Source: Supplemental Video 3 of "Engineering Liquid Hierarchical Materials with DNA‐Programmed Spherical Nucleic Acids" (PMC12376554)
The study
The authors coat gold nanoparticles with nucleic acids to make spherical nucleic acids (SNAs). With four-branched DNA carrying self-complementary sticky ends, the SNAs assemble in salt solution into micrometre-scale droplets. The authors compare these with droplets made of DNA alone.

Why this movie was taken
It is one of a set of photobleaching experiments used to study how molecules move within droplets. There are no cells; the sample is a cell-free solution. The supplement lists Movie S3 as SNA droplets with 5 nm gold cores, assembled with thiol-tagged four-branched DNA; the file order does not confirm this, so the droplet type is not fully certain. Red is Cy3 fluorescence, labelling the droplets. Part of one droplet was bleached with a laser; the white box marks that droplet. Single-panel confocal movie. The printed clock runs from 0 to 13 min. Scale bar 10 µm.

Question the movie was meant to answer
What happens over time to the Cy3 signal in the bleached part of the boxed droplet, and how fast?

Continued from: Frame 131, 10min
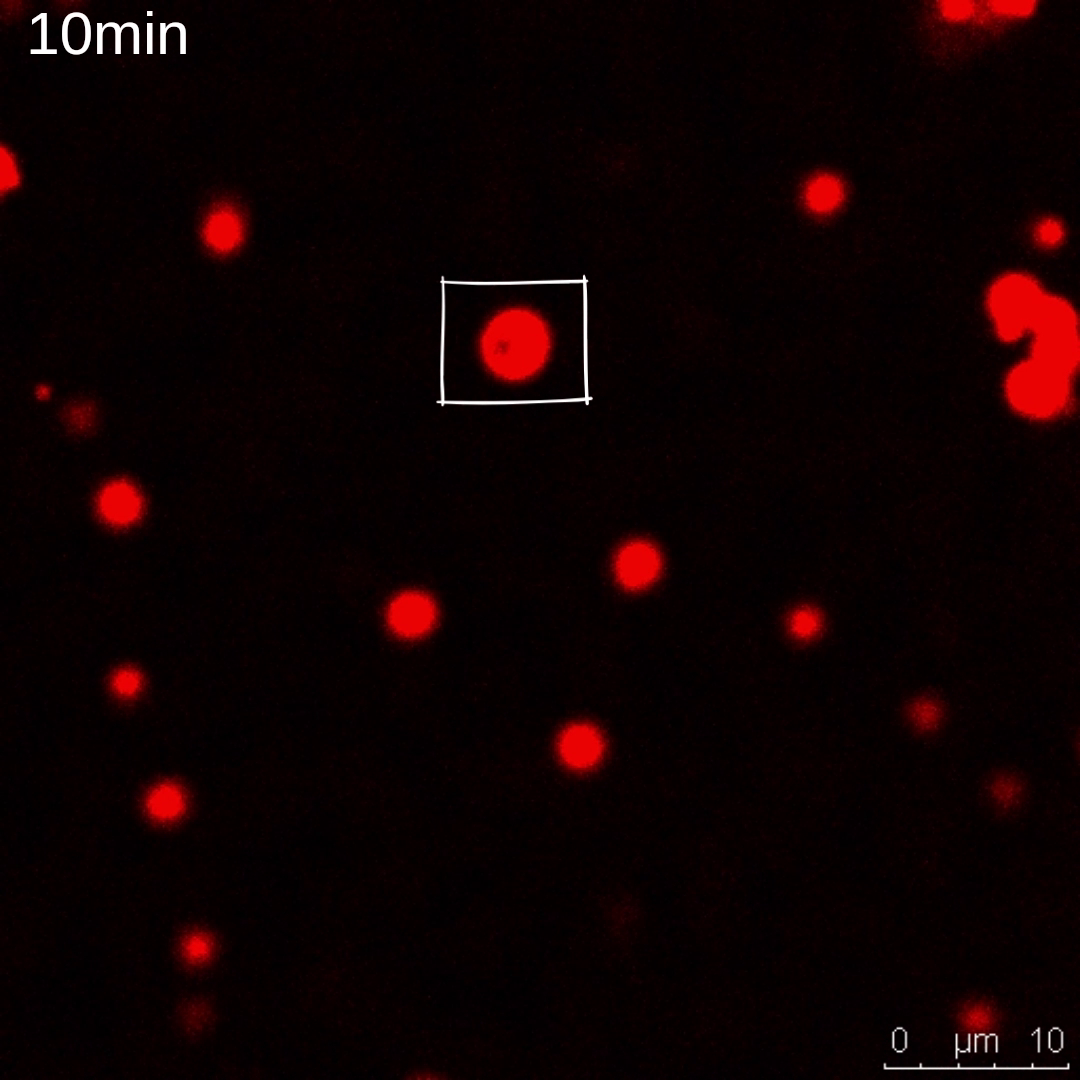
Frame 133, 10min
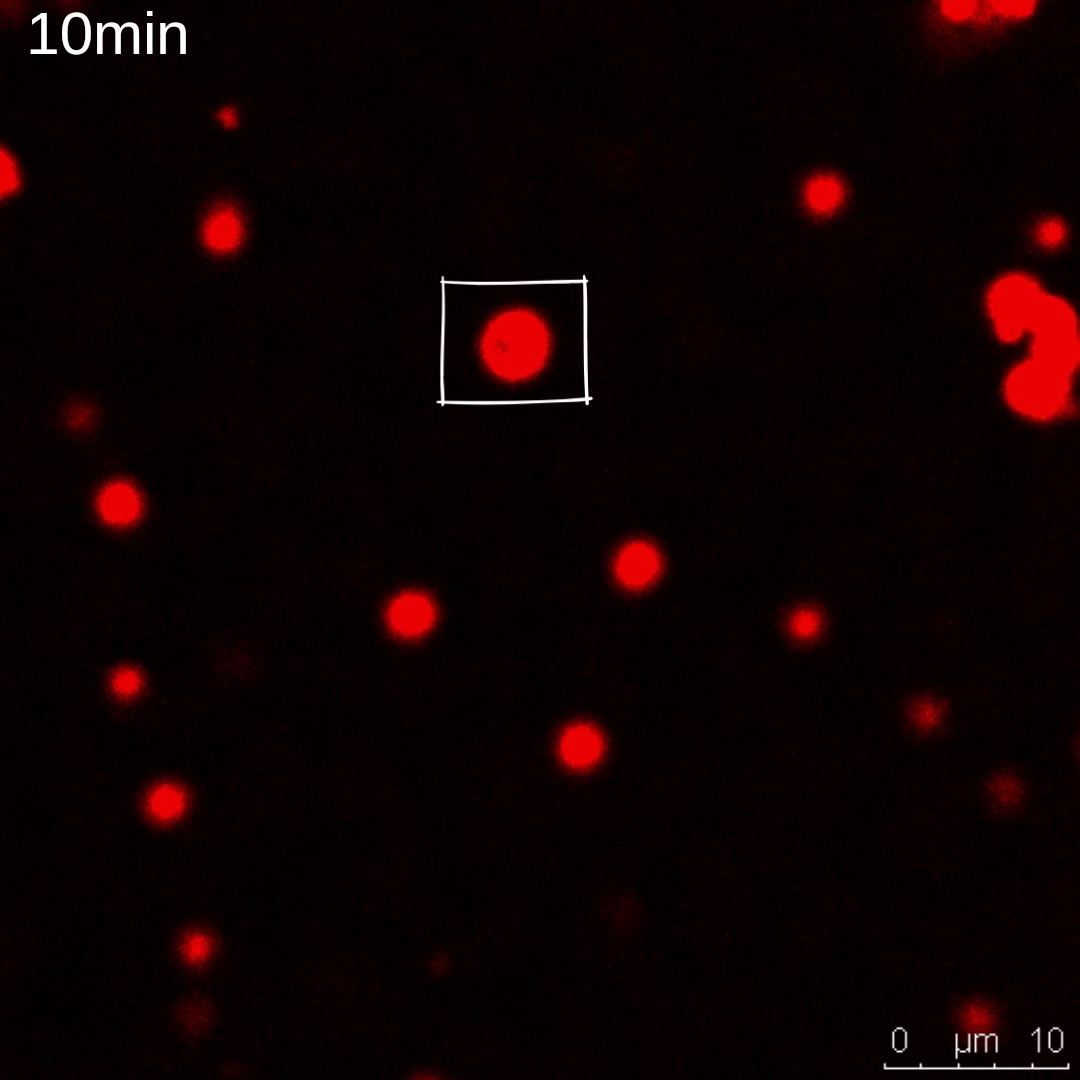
Cy3-DNA is still creeping into the bleached spot of the boxed droplet. The off-centre remnant is paler than before, at about 90% of the surrounding signal against 84%, and reduced to a faint patch about 0.6–0.7 µm wide with a small darker speck. The step continues the earlier trend. Focus is drifting slowly, as the softening edges of the droplets show, so part of this late change could be optical. Even so, it favours slow sticky-end exchange still under way over a plateau, although a small crosslinked fraction could remain, and display saturation may make recovery look more complete than it is.

The tiny droplet present from 9 to 10 min has gone, so it was probably never anchored. A similar one about 1 µm wide now sits some 18 µm away. That is far for Brownian motion in a minute, so a different droplet drifting into focus is more likely. The touching droplets remain unfused.

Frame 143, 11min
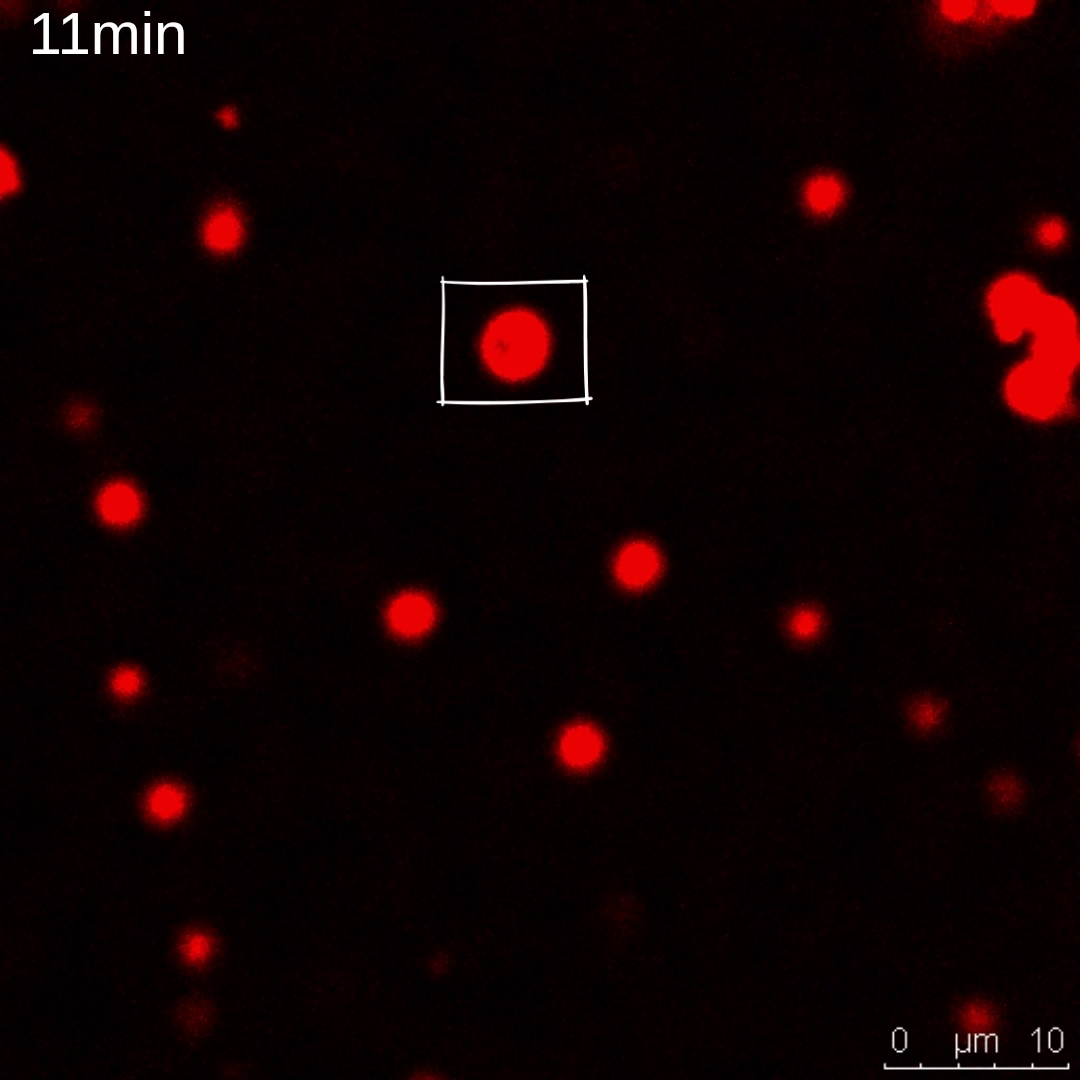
The state of the DNA network in the boxed droplet cannot be updated at 11 min, because the clock has turned over the same scan again. The bleached remnant keeps the same faint, off-centre patch with its small darker speck, and every other droplet also holds its place and brightness, including the roughly 1 µm one that had just arrived and the faintest out-of-focus ones. A free droplet that small should wander micrometres in a minute, so the repeated image, not attachment, explains the stillness. The same happened around 5 and 10 min.

Slow sticky-end exchange and a small, permanently crosslinked fraction both remain possible. Clock and scans do not change in step, so any single time carries an uncertainty of up to about a minute, modest for a recovery lasting many minutes. The touching droplets' unchanged necks add nothing new about fusion.

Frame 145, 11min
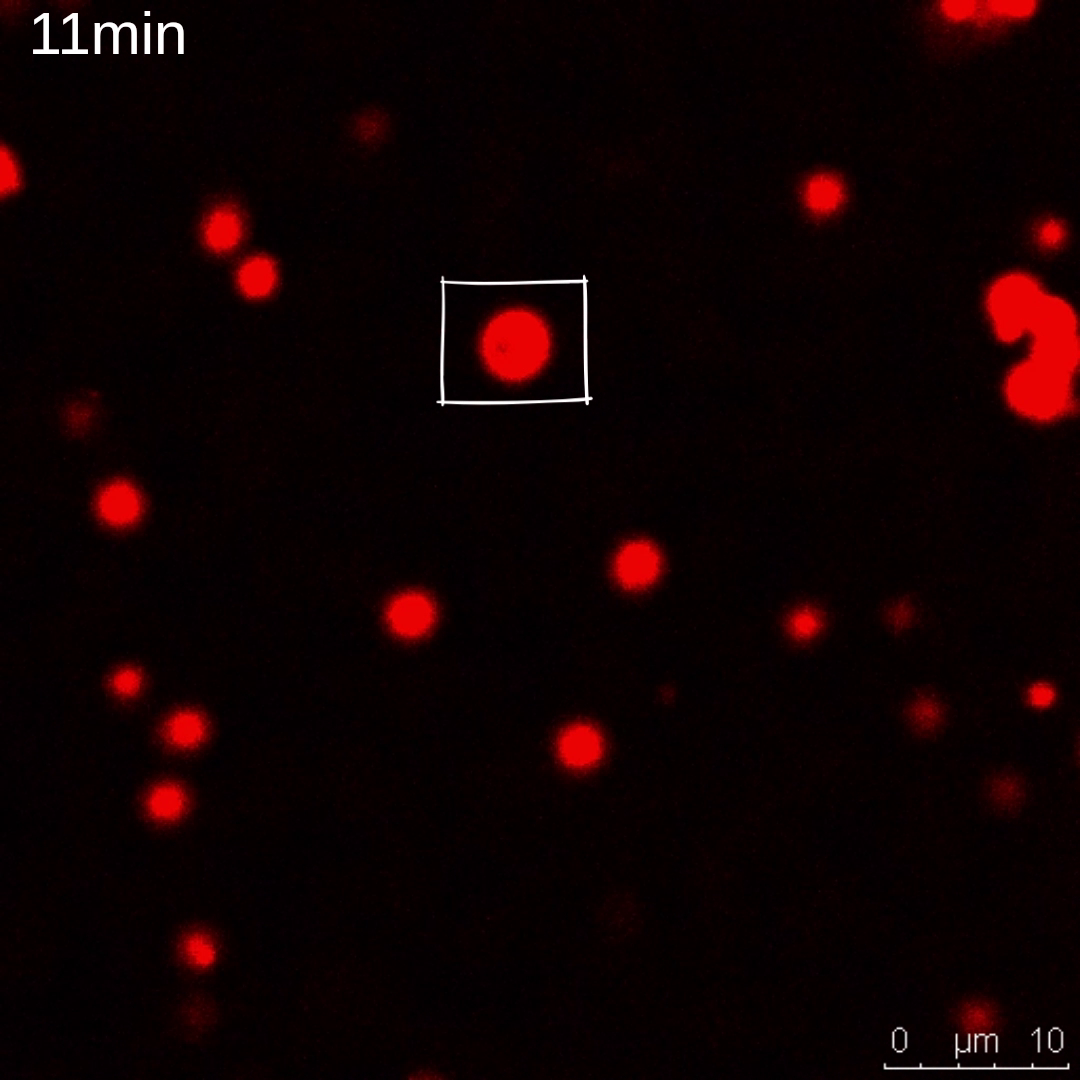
Cy3-DNA is probably still filling the last of the bleached spot in the boxed droplet. The remnant is now a very faint, off-centre patch with a small dark speck, at about 93% of the surrounding signal against 90% before, a step that slow focus drift could match. Most of the displayed contrast has gone over about 11 min, so labelled strands clearly exchange partners, but with a saturated display a sizeable share of the DNA in the spot could remain unexchanged. The speck could be the slow tail of that exchange or a few strands that stay crosslinked.

This is a new scan: the roughly 1 µm droplet that seemed fixed has gone. Two droplets about 2–2.5 µm wide appear, along with a smaller one and several dim ones, probably by drifting or settling, and a small bright body overlaps one settled droplet. Each larger newcomer lies within a few micrometres of a settled droplet without visibly joining it, so they do not test fusion. The touching group keeps its lobes and necks.

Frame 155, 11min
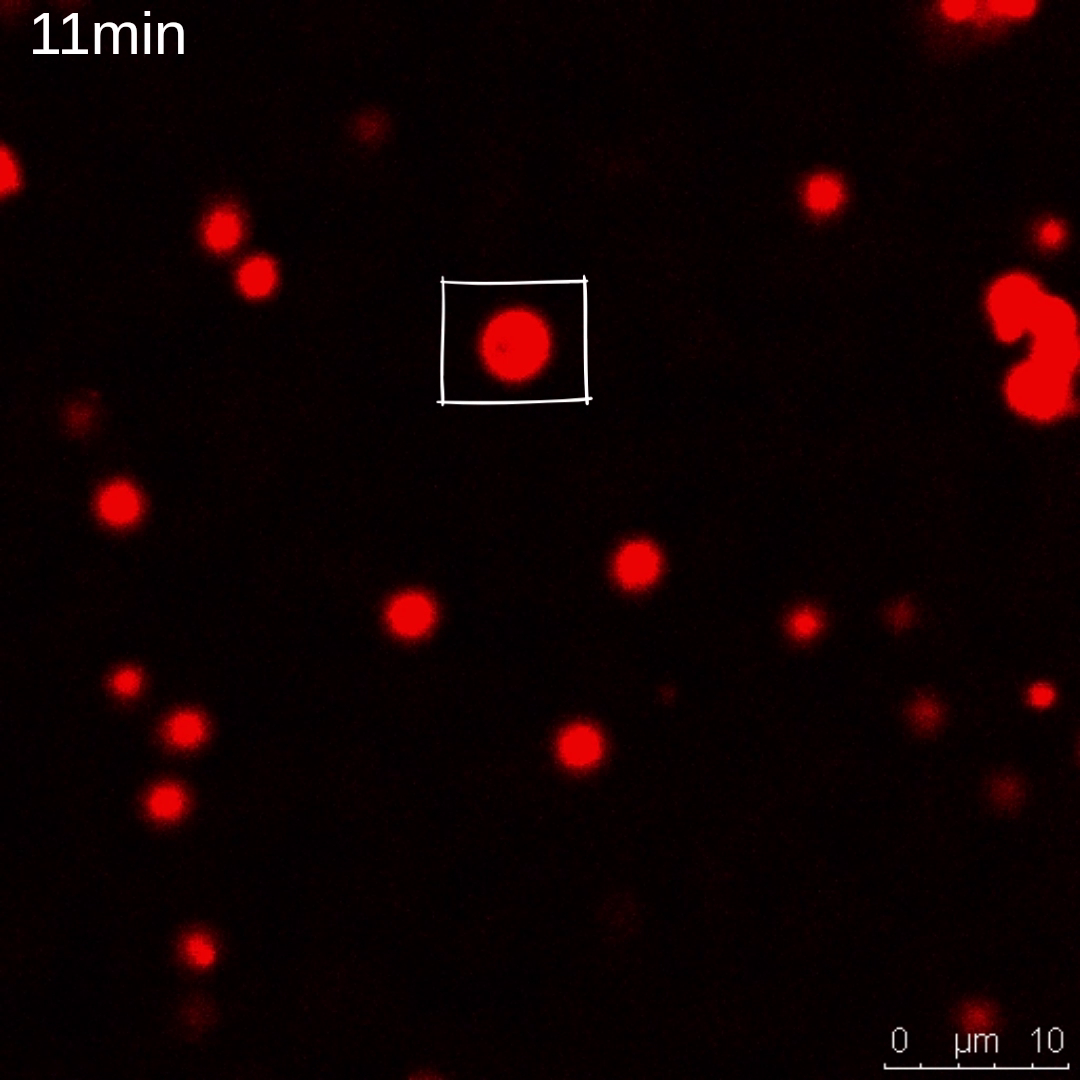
The DNA network in the boxed droplet cannot be judged further over this step. The faint off-centre patch and its dark speck are unchanged, but the clock stays at 11 min and every other droplet, including the smallest and the faintest out-of-focus ones, keeps its place and brightness. This is the same scan still on display, and it cannot separate a slow tail of sticky-end exchange from a small fraction that stays crosslinked. For the same reason, the stillness of the newly arrived droplets does not show that they have attached to the glass, and the unchanged necks of the touching group say nothing new about fusion.

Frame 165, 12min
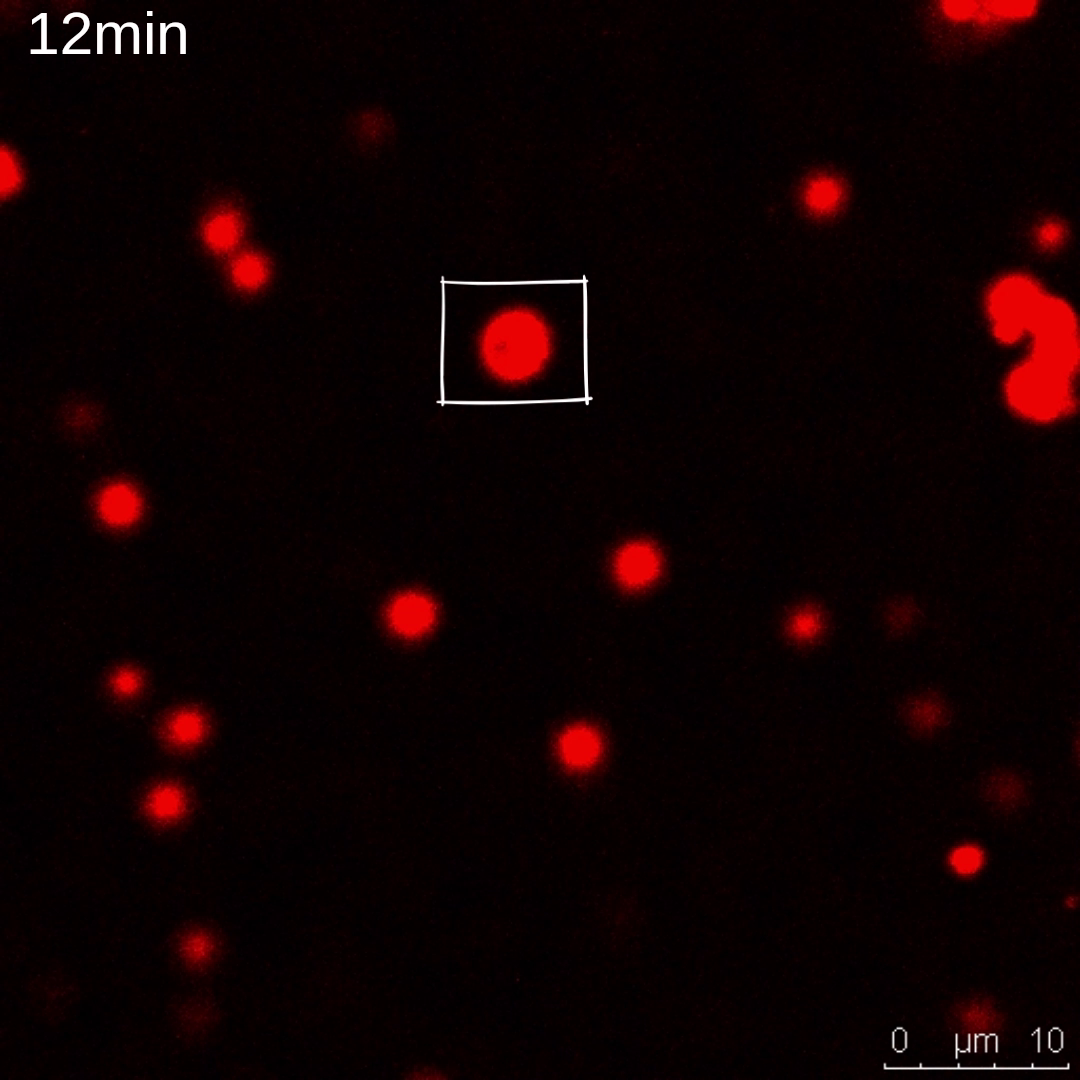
The DNA network in the boxed droplet shows no clear further mixing by 12 min. The bleached remnant is still a very faint, off-centre patch with its small dark speck, within flicker of before. This is a new scan, because other droplets have moved, so the pause is not just a repeated image. Either the last Cy3-DNA exchange is too slow to show in one step, or some strands stay crosslinked. Several settled droplets look slightly dimmer and softer, so a small focus drift may add uncertainty.

One recent arrival has shifted about 0.5 µm toward its settled neighbour, narrowing their centre spacing from roughly 3.2 to 2.6 µm without visibly merging. That small step suggests loose tethering to the glass; exposed sticky ends might hold them if they touch, but chance motion is enough to explain it. Elsewhere a small droplet has left and one about 2 µm wide has appeared roughly 10 µm away, probably a different droplet drifting into focus. The touching group remains unfused.

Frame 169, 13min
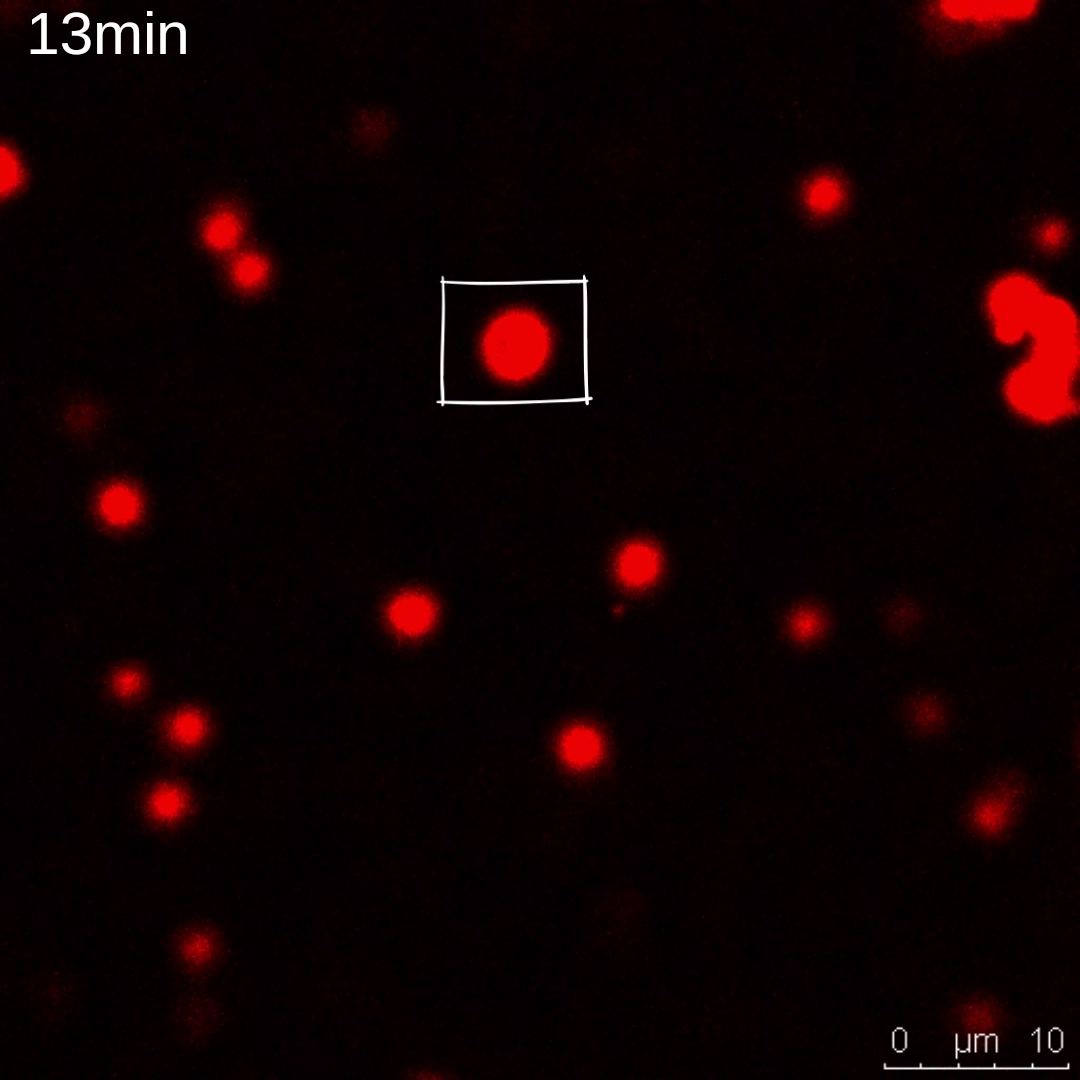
Cy3-DNA has probably reached nearly all of the bleached spot in the boxed droplet. By 13 min the dark speck is barely discernible, with the spot at about 98% of the surrounding displayed signal. This last step completes the gradual narrowing and lightening seen since bleaching, so slow sticky-end exchange now fits better than a visibly large, permanently crosslinked patch. Simple diffusion still suggests roughly 0.0002 µm²/s, but display saturation and continuing focus drift mean that uniform brightness does not prove full recovery.

The touching group nevertheless keeps its lobes and necks after 13 min. Strands can therefore trade partners locally while whole droplets still resist reshaping, perhaps because the network is very viscous or elastic, or because glass contact pins them. In the cluster at the field edge, the dim gap between the two bright bodies, which has been filling since they appeared, is now almost as bright as they are. They may be coming into contact or fusing, but out-of-focus parts entering focus would look the same.

Elsewhere, a small bright droplet has left, and a blurrier one now overlaps a dim droplet about 3 µm away; overlap alone does not show contact or fusion. The close pair keeps its 2.6 µm spacing.

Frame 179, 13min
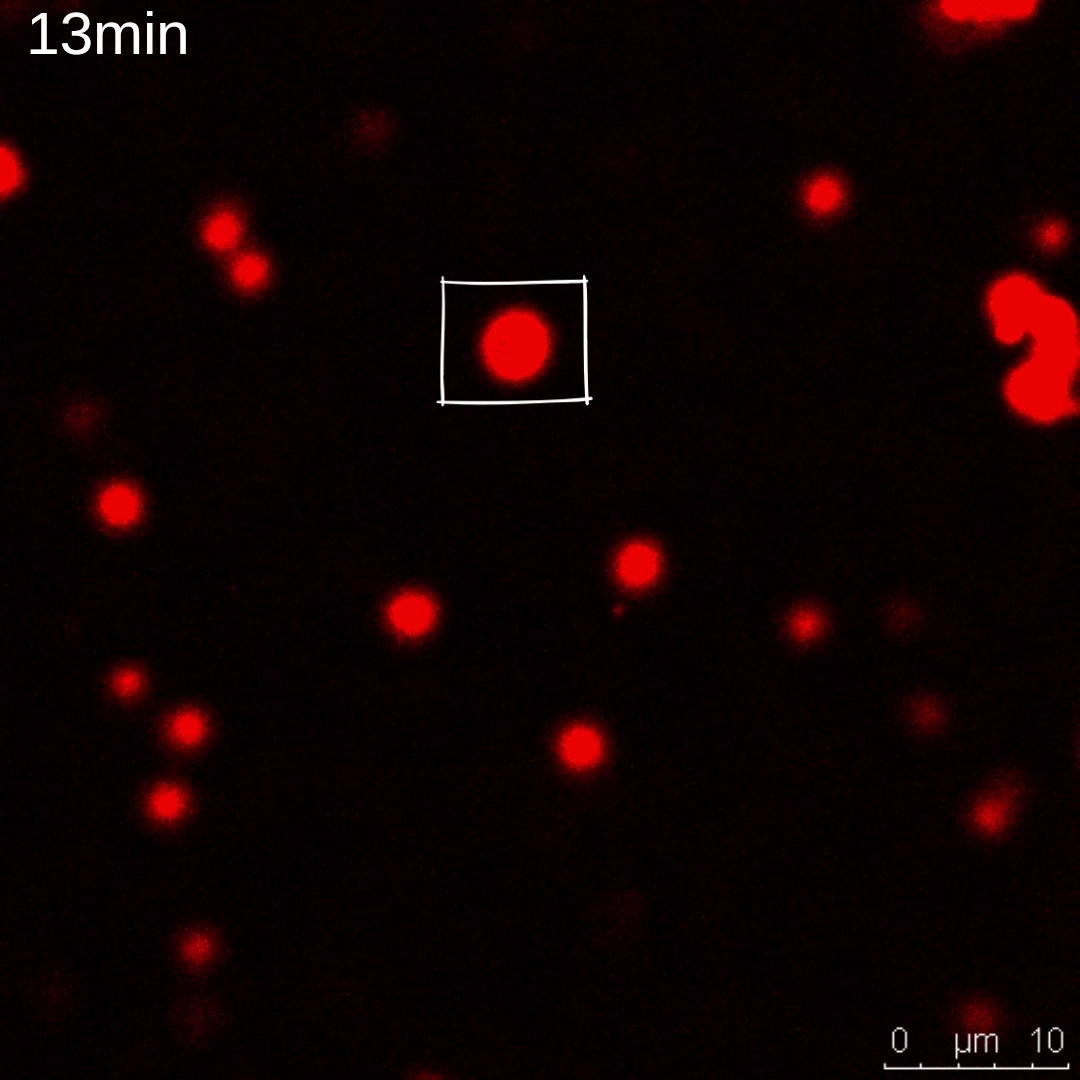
The DNA network in the boxed droplet cannot be followed further here. It still looks almost uniform, with at most a trace of the dark speck, but every other droplet, including the faintest out-of-focus ones and the blurry overlapping pair, keeps its place and brightness while the clock stays at 13 min. This is the same scan still on display, so it says nothing new about exchange, attachment or fusion.

Over the whole movie, the bleached spot lost its contrast over many minutes, best explained by Cy3-DNA slowly trading sticky-end partners within the droplet. If refilling is internal, bleached strands must have spread outward as unbleached ones moved in. The spot covered roughly a tenth of the droplet's cross-section, so complete mixing should leave the whole droplet slightly dimmer, which a saturated display would hide. Near-uniformity thus fits a slow, viscous network but cannot exclude an immobile fraction. Cy3 alone does not show whether the gold cores moved, though in the companion bright-field recording a lighter patch at the same place fades over similar minutes. That fade could mean absorbing gold–DNA refilling the spot, or only the Cy3 whose own absorption returns.

